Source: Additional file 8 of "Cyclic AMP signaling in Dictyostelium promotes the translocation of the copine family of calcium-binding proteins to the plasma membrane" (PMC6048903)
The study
The authors express GFP-tagged copines, a family of proteins with two C2 domains and an A domain, in the amoeba Dictyostelium discoideum, and study where each one is located and how it behaves when cells receive signals that raise intracellular calcium.

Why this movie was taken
It is one of a set covering five copines, each tagged at either end, plus a GFP-only control. Here a live wild-type axenic (NC4A2) cell expresses copine E with GFP at its N-terminus (green = GFP-CpnE). Cells were starved for 1 h, pulsed with 50 nM cAMP every 6 min for 5 h, then plated on glass in buffer with 2 mM calcium and 2 mM caffeine (which stops cells making their own cAMP). They were then globally stimulated with 5 µM cAMP. Single panel, laser scanning confocal, 60× oil objective; one image every 3 s, 21 frames (about 1 min), played at 2 frames per second. No clock or scale bar is visible in the frames seen; the exact moment of cAMP addition is not marked.

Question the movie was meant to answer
Does the distribution of GFP-CpnE in the cell change after cAMP stimulation and, if so, where, when and for how long?

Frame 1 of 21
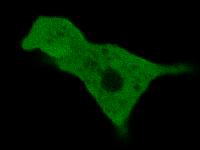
This starved *Dictyostelium* cell is holding GFP-CpnE as a mostly soluble cytosolic pool. The fluorescence fills the cell body and its extensions fairly evenly, with no continuous bright rim along the plasma membrane. Slight brightening in the broad lobe is probably thicker or organelle-poor cytoplasm rather than recruitment.

Copines carry two C2 domains, which in many proteins bind acidic membrane phospholipids when calcium rises, and an A domain thought to bind partner proteins. Five hours of cAMP pulses drive the cell toward aggregation competence, when it normally expresses the cAMP receptor cAR1. In such cells, cAMP acting through cAR1 and G proteins triggers a brief rise in cytosolic calcium, largely dependent on calcium entering from outside, hence the calcium in the buffer. Caffeine suppresses the cell's own cAMP signalling, so the added dose should dominate. The experiment asks whether that signal moves CpnE from cytosol to membrane.

The cell is elongated, with a broad lobe at one end and thin, tapering projections at the other, which suggests polarity, although one frame cannot show its direction of travel. GFP-CpnE is excluded from a large round compartment, either a vacuole or the nucleus, and from smaller, probably vesicular ones. The cell looks unstimulated or not yet responding.

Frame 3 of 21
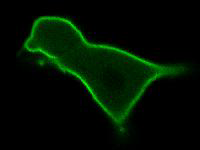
The cell is responding: GFP-CpnE leaves the cytosol and binds the plasma membrane within about 6 s. Three seconds in, the rim is still thin and patchy, strongest along parts of the flanks, while much protein remains soluble. By the current frame, CpnE lines nearly the whole outline, from broad lobe to tapering end, and the cytosolic signal has fallen to a little under half its starting level. Loss inside with gain at the edge, and little shape change, indicates redistribution rather than new protein or cell thinning. The total signal in this optical section also falls, by about a fifth, probably because CpnE bound to the upper and lower membrane lies outside the section.

Diffusion and capture can explain this speed across a cell this small. Probably cAMP has raised calcium and CpnE's C2 domains now grip acidic lipids, but calcium is not imaged, and cAMP-induced phosphoinositide changes could contribute. The near-complete rim fits a uniform stimulus acting on receptors all around the cell. Internal compartments gain no visible rim, so the binding appears selective for plasma membrane; the large round one is harder to see because the surrounding cytosol has emptied. Small spots just outside the body are probably CpnE on fine membrane projections.

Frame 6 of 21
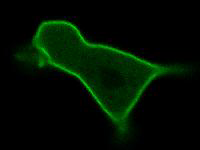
The cell reaches its fullest CpnE recruitment early in these 9 s and then begins to let go, so the response is a peak rather than a held plateau. The rim is brightest, and the cytosol emptiest, about 6 s after the rim first appeared; by the current frame the rim's excess over the cytosol has already dropped by about a fifth and the cytosol has begun to refill. The rim stays continuous around the whole outline and is somewhat stronger along the flanks than at either end, as expected if binding sites are available all around a uniformly stimulated cell. Individual molecules may still be exchanging, which the rim alone cannot reveal.

The large round compartment stands out again as a dark exclusion because the cytosol around it is brighter. Probably this is CpnE coming off as calcium begins to fall; in other work with a calcium reporter, cAMP-stimulated Dictyostelium cells peak at about 12 s and return toward baseline within 50 s (PMC13696953). Calcium is not imaged here.

The broad lobe is also pulling in: its small side bulge withdraws and its end rounds, so its area shrinks by about a tenth while the rear body holds its shape. In other work, a uniform cAMP dose makes Dictyostelium cells briefly retract and round up through actin and myosin II; this may be the start of that. Blurred signal beside the lobe is probably membrane projections outside the focal plane.

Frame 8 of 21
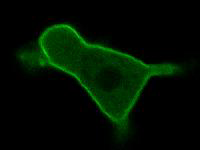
The cell is now clearly releasing CpnE from the plasma membrane back into the cytosol, continuing the refilling noted earlier. Over these 6 s the rim dims and thins but stays continuous, and its excess over the cytosol falls to roughly half of its peak, while the interior brightens and the large round compartment stands out more clearly against it. Opposite changes at rim and cytosol argue against bleaching or a simple focus shift. Release proceeds more gradually than recruitment did and occurs all around the cell, with neither end clearly keeping CpnE longer than the other.

Probably cytosolic calcium is falling as pumps remove it and receptor signalling adapts, weakening the C2 domains' grip on lipids. That cAMP is presumably still present would fit adaptation, but neither calcium nor cAMP is imaged.

The broad lobe keeps rounding and drawing inward, consistent with the cringe-like retraction proposed earlier. The thin lateral projection now looks shorter, thicker and blunter, perhaps through retraction, although some of it may have moved into the focal plane.

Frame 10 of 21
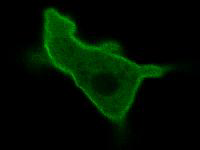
The cell has switched from drawing in to pushing out, while CpnE continues to leave the plasma membrane. Within 3 s the rounded lobe sends out a blunt protrusion that gains most of its length at once; over the next 3 s it mainly broadens as a second, smaller bulge becomes obvious on the adjacent flank. The lobe's rounding was therefore brief and did not develop into whole-cell rounding. In other work, a uniform cAMP dose gives Dictyostelium an early actin burst and then a second one at about 20–25 s that correlates with pseudopod extension (PMC3795335). These are probably such actin-driven pseudopods. However, blebs, pushed out by pressure, typically appear in under a second (PMC5051935), so a bleb cannot be excluded for the first one at this frame rate, and actin is not labelled.

The rim is dimmer and more diffuse but still traceable, at roughly a third of its peak, and the cytosol is brighter, extending the gradual release. CpnE enters the new protrusions without forming a distinct cap at their tips, so it does not behave like a leading-edge marker here. Their fuller glow probably reflects returning cytosolic CpnE plus sloping membrane. The lateral projection first shows as a rimmed process with a thin bent tip and then as a short stub with a faint tail, so it is shortening or its end has left focus.

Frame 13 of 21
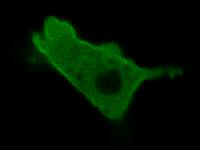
The cell has now returned most of its CpnE to the cytosol, about 33 s after the rim first appeared. Over these 9 s the interior brightens steadily toward its starting, near-even fill. The rim breaks down into faint stretches, clearest along the flanks near the lobe. Small dark compartments reappear beside the large round one because the cytosol around them has refilled. Recruitment was therefore reversible and transient, taking seconds to build and tens of seconds to decay, which fits weakening of calcium-dependent binding, although calcium remains unseen.

The cell is also redirecting its protrusions. The first pseudopod stops advancing and gives back about half its length, while a new one emerges at the lobe's base and sharpens into a thin finger or ruffle. Its brighter edge may be residual CpnE or folded membrane. Scattered protrusion is expected when uniform cAMP gives no direction. At the opposite end the tapered rear apex draws in and blunts, so contraction is now reaching the rear body that had held its shape. The lateral projection now continues as a thin, beaded strand, so some of its earlier apparent shortening was probably focus; it may be a retraction fibre.

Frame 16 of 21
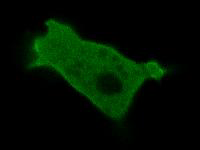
The cell has all but finished returning CpnE to the cytosol, about 42 s after recruitment began. Over these 9 s the last flank stretches fade into a nearly even fill, close to the starting state, so little membrane-bound CpnE remains even though cAMP is presumably still present. Brighter edges persist only on the small ruffle at the lobe's base and around the lateral knob. These are probably folded or curved membrane, although locally retained CpnE cannot be excluded.

The cell keeps remodelling its front. The first pseudopod shrinks to a small hooked tip and the flank bulge flattens, while cytoplasm fills the cleft between lobe and ruffle, making one broad, scalloped front. A tapered spike now joins the body where only faint, detached spots lay, so those were probably parts of a process near or outside the focal plane.

The lateral strand stays long and beaded for 3 s, then gathers into a rounded knob near the body. This supports a retraction fibre being reeled in, its surplus membrane bunching up, though part may have left focus.

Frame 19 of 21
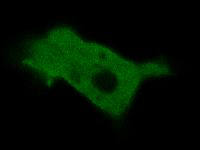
The cell now holds CpnE in the cytosol again, about 51 s after the rim first appeared, and shows no second round of recruitment. The bright edges on the ruffle and lateral knob fade as those structures change shape, which fits folded membrane, although late release of locally held CpnE would look similar. The large compartment and a smaller one beside it stand out sharply against the refilled cytosol.

Protrusion continues without the rim, so sustained CpnE enrichment at the membrane is not needed for it. A thin, straight filopodium-like process appears at the ruffle for one frame, then retracts or leaves focus. The first pseudopod's hooked tip merges into a rounded bulge, and cytoplasm broadens the front toward the lower spike. Its blurred margin suggests that the membrane slopes or lifts off the glass.

The lateral knob sprouts tapered points, then lengthens into a blunt extension, so it was not simply a retraction fibre being reeled in; it is probably a process that can re-extend, partly through focus changes.

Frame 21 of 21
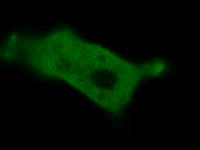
The cell ends with CpnE still in the cytosol, about 57 s after the rim first appeared, and a whole-cell rim has not returned. For this cell, then, the movie shows one transient recruitment: the rim peaked about 6 s after it appeared, declined straight away, and was almost gone some 36–40 s after appearing. That fits a short calcium rise followed by adaptation, though neither was measured.

Meanwhile the front keeps reorganising and the cell shifts toward it. The ruffle's spike and pointed edge disappear, leaving a smoother margin, while an isolated patch appears ahead of the lobe and is joined 3 s later by a second, with dim signal linking them to the body. These are probably the tip of a pseudopod partly outside the focal plane, although a neighbouring cell cannot be excluded. Their brightness may be folded membrane or locally bound CpnE. The rear apex draws in further and the rear body's area shrinks as the lobe region spreads, which suggests that the lobe end is the working front.

The lateral extension gathers back into a bright knob on a dimmer neck, so it is still changing shape or focus. The large compartment becomes flatter and more angular, through deformation or a shifted optical section, which does not settle its identity.

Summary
In this aggregation-competent cell, CpnE behaves as a soluble protein that can bind the plasma membrane reversibly. Probably cAMP receptors trigger a short calcium rise that tightens the C2 domains' grip on acidic lipids, but neither calcium nor lipids were imaged. At 0 s CpnE fills the cytosol almost evenly. A patchy rim appears at 3 s and surrounds nearly the whole cell by 6 s, while the cytosol empties to less than half its starting signal. The rim peaks at about 9 s and declines straight away, without a held plateau: its excess over the cytosol is down by a fifth at 15 s and by about half at 21–22 s. By 36 s only faint stretches remain, and by about 39–45 s CpnE is almost all cytosolic again, where it stays to 60 s. Meanwhile the broad lobe draws in and rounds by 15–21 s, then pushes out a blunt protrusion by 24 s. Further protrusions form and withdraw as the rim disappears, in keeping with the cringe and later pseudopod extension known from other stimulated cells, and the rear apex draws in, so the cell shifts slightly toward its lobe.

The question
Yes. GFP-CpnE moves from the cytosol to the plasma membrane around the whole cell, without lasting enrichment at either end. Frames 1 to 3 show recruitment, frame 4 the peak, frames 5 to 13 release, and frames 14 to 21 the recovered cytosolic pool. The rim lasts roughly 35–40 s from first appearance to near-complete loss. In the companion control movie, a cell with GFP alone forms no rim, so the rim depends on the copine part. In the companion movie of CpnE tagged at its other end, the rim also forms and reverses, but more slowly and weakly: it appears at about 9 s, peaks near 21 s and is almost gone by about 45 s. Where and for how long are therefore answered clearly for this cell. When is answered only partly: the caption says imaging follows stimulation, but the moment of cAMP addition is unmarked, so the true delay is unknown. One cell per movie cannot establish how typical the kinetics are, nor that calcium causes the response, although the reported calcium transient (peak at about 12 s, near baseline within 50 s; PMC13696953) has a similar duration.

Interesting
1. CpnE forms a plasma-membrane rim but none visible around the large dark compartment (frame 6). This could mean that CpnE reads plasma-membrane lipids, not calcium alone; its relative CpnA labels intracellular vacuoles as well (PMC1327671). Moderately sure, since a weak rim could be missed and the compartment may be the nucleus. Test by co-imaging nuclear, vacuole and phosphatidylserine or PI(4,5)P2 markers, and by depleting those lipids.

2. The lobe resumes protruding while CpnE is leaving the membrane (frames 8 to 10). This may simply be the second actin burst, known at about 20–25 s after cAMP and correlated with pseudopod extension (PMC3795335); alternatively CpnE may restrain protrusion, or falling calcium may accompany both. Low confidence in any causal link. Test with calcium and actin reporters in the same cells, and compare protrusion timing in cpnE-null cells.

3. The lateral knob and the patches ahead of the lobe look bright after the general rim has gone (frames 16 and 21). Locally retained CpnE is possible, but folded membrane or focus is at least as likely, so confidence is low. Test by volume imaging, taking the ratio of GFP-CpnE to a uniform membrane dye and a cytosolic marker.

